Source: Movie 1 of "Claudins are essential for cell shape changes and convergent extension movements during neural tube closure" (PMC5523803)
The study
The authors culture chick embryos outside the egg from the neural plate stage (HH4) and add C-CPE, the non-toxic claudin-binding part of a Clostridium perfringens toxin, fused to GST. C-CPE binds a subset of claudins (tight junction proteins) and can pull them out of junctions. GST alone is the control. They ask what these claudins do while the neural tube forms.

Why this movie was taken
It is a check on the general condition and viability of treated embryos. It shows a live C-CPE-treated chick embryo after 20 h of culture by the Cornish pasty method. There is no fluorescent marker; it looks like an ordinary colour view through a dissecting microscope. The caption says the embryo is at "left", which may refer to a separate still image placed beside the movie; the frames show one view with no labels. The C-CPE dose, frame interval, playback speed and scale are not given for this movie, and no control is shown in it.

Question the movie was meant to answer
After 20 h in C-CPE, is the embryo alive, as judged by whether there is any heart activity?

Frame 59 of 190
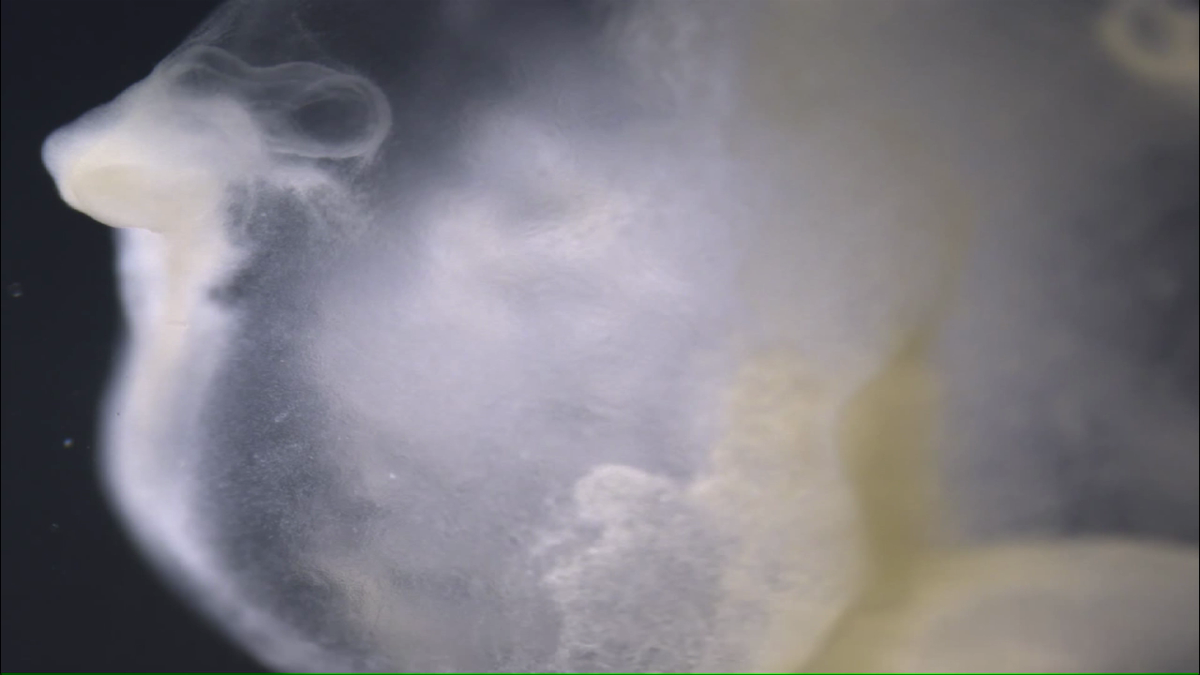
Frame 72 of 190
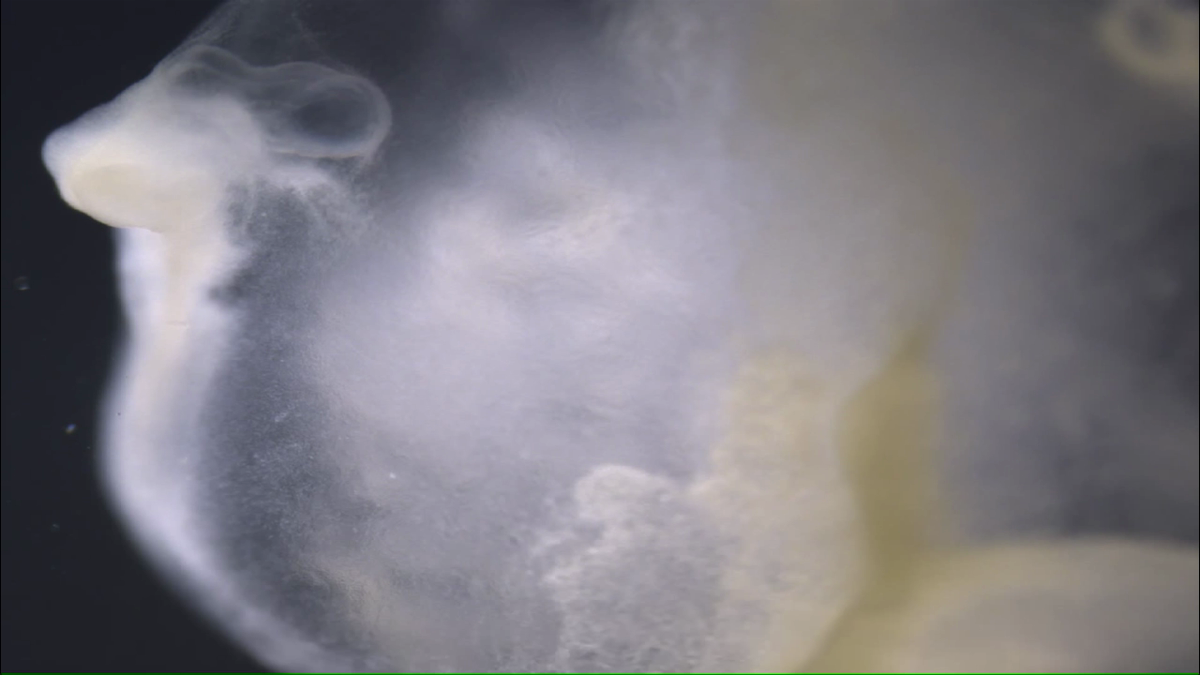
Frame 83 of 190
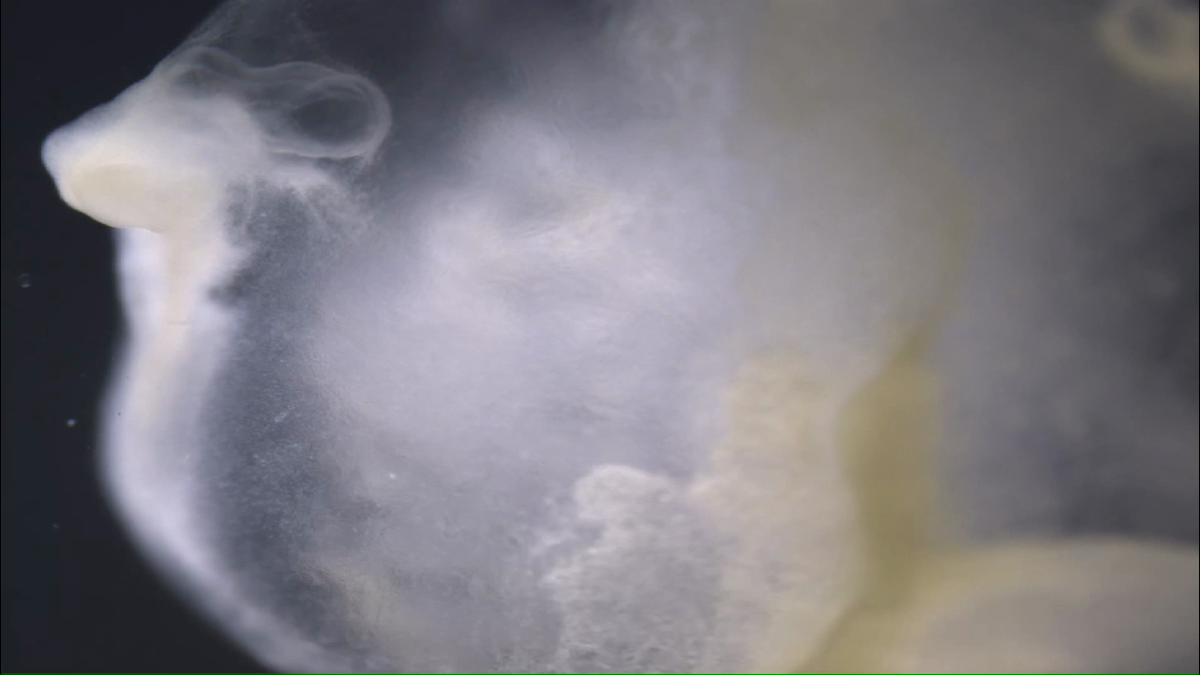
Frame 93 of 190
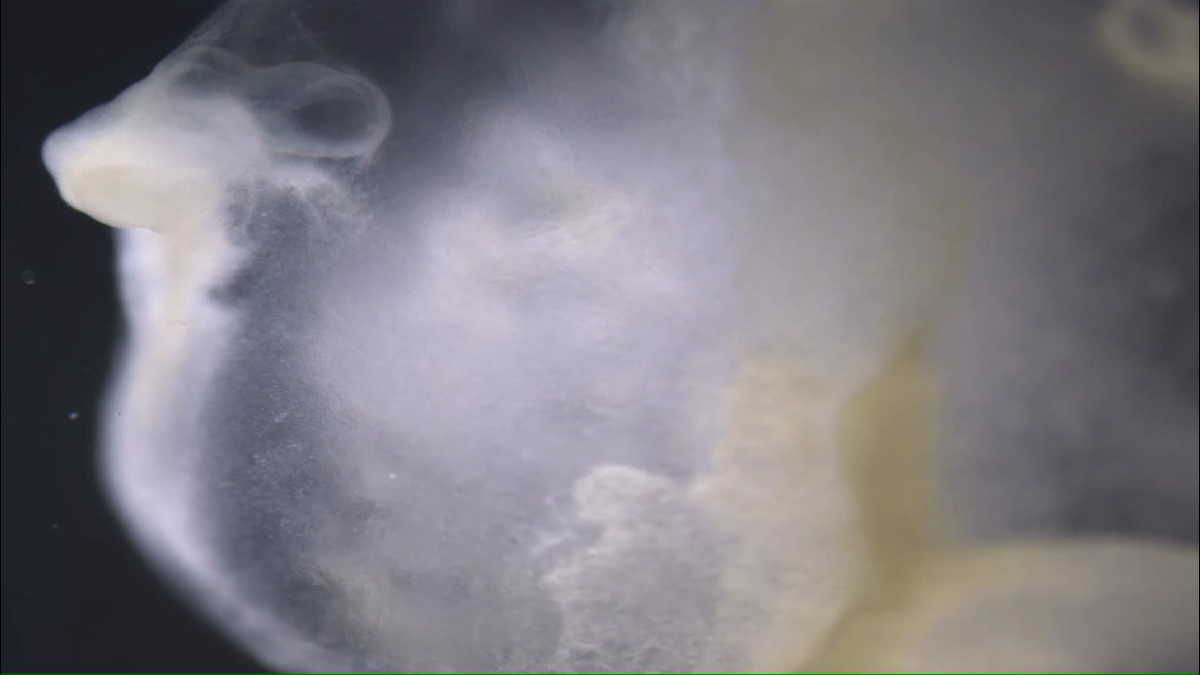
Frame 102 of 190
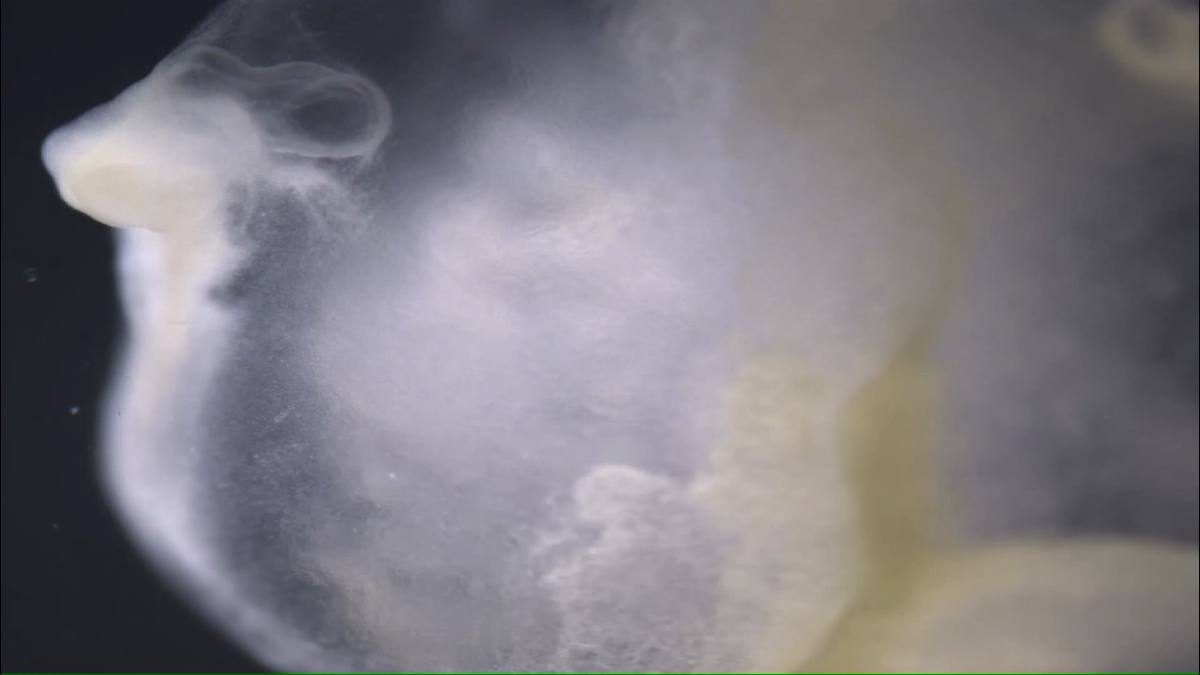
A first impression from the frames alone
The two parts of the heart loop contract out of step, as in a travelling contraction. Seen in the full-frame-rate views recorded in the notes: at frame 63 the wall next to the head is drawn in while the outer end is wide, and at frame 72 this is swapped. The same swap occurs from frame 132 to 143. Known: the early chick heart tube carries a peristalsis-like contraction wave through coupled cardiomyocytes. Inference: conduction along the tube survives C-CPE, which is more than a yes/no viability result. Direction is not secure because new views come only about every tenth frame. A reversed wave or a conduction delay would be worth finding.

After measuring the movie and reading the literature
Treated chick heart beats in ordinary, staggered fashion
In one chick embryo treated with a claudin-removing protein, the heart stretch next to the head and the outer loop move about a sixth to a quarter of a beat apart, as expected of a normal early heart tube, but the movie is too coarsely sampled to show which goes first or whether a wave really travels.

First, what could not be tested. There is one treated embryo and no control movie, so nothing here shows what C-CPE does or spares in heartbeat timing. Direction cannot be read, because the beat is sampled only about twice per cycle or less. And a travelling wave cannot be told from two segments with different timing.

What is seen: the heart beats, and its two visible parts are offset. The file has 190 frames but 20 real images, 9-11 frames apart. Frames 63 and 72 do show the reported swap. At 132-143 the parts also move oppositely, though at 132 the outer part is at mid position, not wide. The swap is not the rule: wall positions move oppositely in 8 of 19 steps and together in 11; widths move oppositely in only 4-5 of 19. One frequency, about 0.43 cycles per image, explains over 80% of both traces, far above time-shuffled data. The alternation of in-step and out-of-step stretches is therefore slow sampling of one repeated beat.

The offset depends on how it is measured: 79 degrees from wall position, 66 after removing head motion, 44-74 from widths. All six 95% intervals exclude zero and half a beat. The near-head limb shifts bodily nearly as much as it narrows, so the eye overstates the offset. Inward phase rises from 32 to 113 degrees beside the neck and is nearly flat along most of the outer bend. It does so in both halves of the movie, and a synthetic in-phase heart gives no gradient. The outer tip does not fit: its weak motion has another phase.

The simplest explanation is an ordinary early heartbeat. A review describes a travelling contraction from ventricular inflow to outflow; in older chick hearts the outflow widens during ejection and then closes progressively. Pure blood exchange would give half a beat, which is excluded, but partial passive pulling with a delay is not. The near-head limb being outflow, and the bend leading, are inferences from anatomy and normal physiology.

The source paper reports that treated hearts beat with normal size and looping; what I read does not describe contraction order. I found no report of contraction order after claudin removal in one search. What is left as new is small: a staggered beat, of the textbook kind, visible in one treated embryo. The reader's inference that conduction survives C-CPE is plausible but untested.

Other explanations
1. Two segments with different timing and a blend between, no travelling wave. For: phase is flat along the outer walls; non-negative weights of the two ends reproduce 11 of 12 contour points (the x=205 point has a small negative outer weight) with R2 at least 0.91. Against: nothing decisive; phase already rises from 32 to 60 deg inside the high-amplitude near-head limb, but a blend allows that. About 0.35.

2. Near-head limb partly passive: pushed, pulled or filled by the outer part. For: bulk shift 0.76 px is about as large as its narrowing 0.86 px; it is near its widest when the outer part is narrowest (frame 72). Against: pure blood exchange predicts about 180 deg, all lags are 44-79; narrowing has its own phase, 68 deg. As main account 0.18. An elastic delay (the reader's refuting case) is not excluded by this movie.

3. Head rocking. For: head edge moves at the beat. Against: 0.21 px; lag remains 66 deg (49-83) after subtraction. 0.03.

4. Codec artefact. Against: refinement steps in a check show no structured motion; phases repeat in both halves. 0.02.

5. All segments narrow together. For: widths change together in 14-15 of 19 steps. Against: 4 of 4 width-lag intervals exclude zero; synthetic in-phase control is flat. 0.04.

(Rivals 1 and 2 overlap with the main explanation.)

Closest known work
Nearest: PMC6463132 (opened, passages), review of tubular hearts: the primary ventricular tube contracts as a travelling wave from its inflow to the end of the outflow. Same: staggered motion along the tube. Differs: untreated; direction known there.
PMC3402486 (opened, passages), HH18 chick outflow by OCT: wall expands during ejection, then closes proximal to distal; the distal part may just follow pressure. Same: graded timing in the limb, and the passive rival. Differs: older, untreated.
PMC5753120 (opened, passages): valveless pump models; background.
PMC7403774 (abstract only): mouse tubular heart pumping.
PMC5523803 (source, opened): beating only.
Left as new: only that a staggered beat is visible in one C-CPE-treated embryo. One search found no report of contraction order after claudin removal; that is a limited search.

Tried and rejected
A check sliced the time axis by mistake; its frame list and similarity matrix are discarded (a check replaces them). A check failed at plotting; redone in a check. My earlier count of 10 together / 9 opposite was an error: 11 / 8. The two-source test cannot separate wave from blend. Weak-edge registration (upper 320, tip, lumen upper) was noisy (R2 0.23-0.49). Drifting specks did not tell whether the 9/11/10 frame spacing is real capture timing: steps did not follow the spacing. No video file with frame-rate metadata was found. Searches 20, 22, 23, 24 and 31 added nothing directly usable on conduction, claudin-10, reversed waves, heart rate or slow outflow contraction beyond papers already listed.

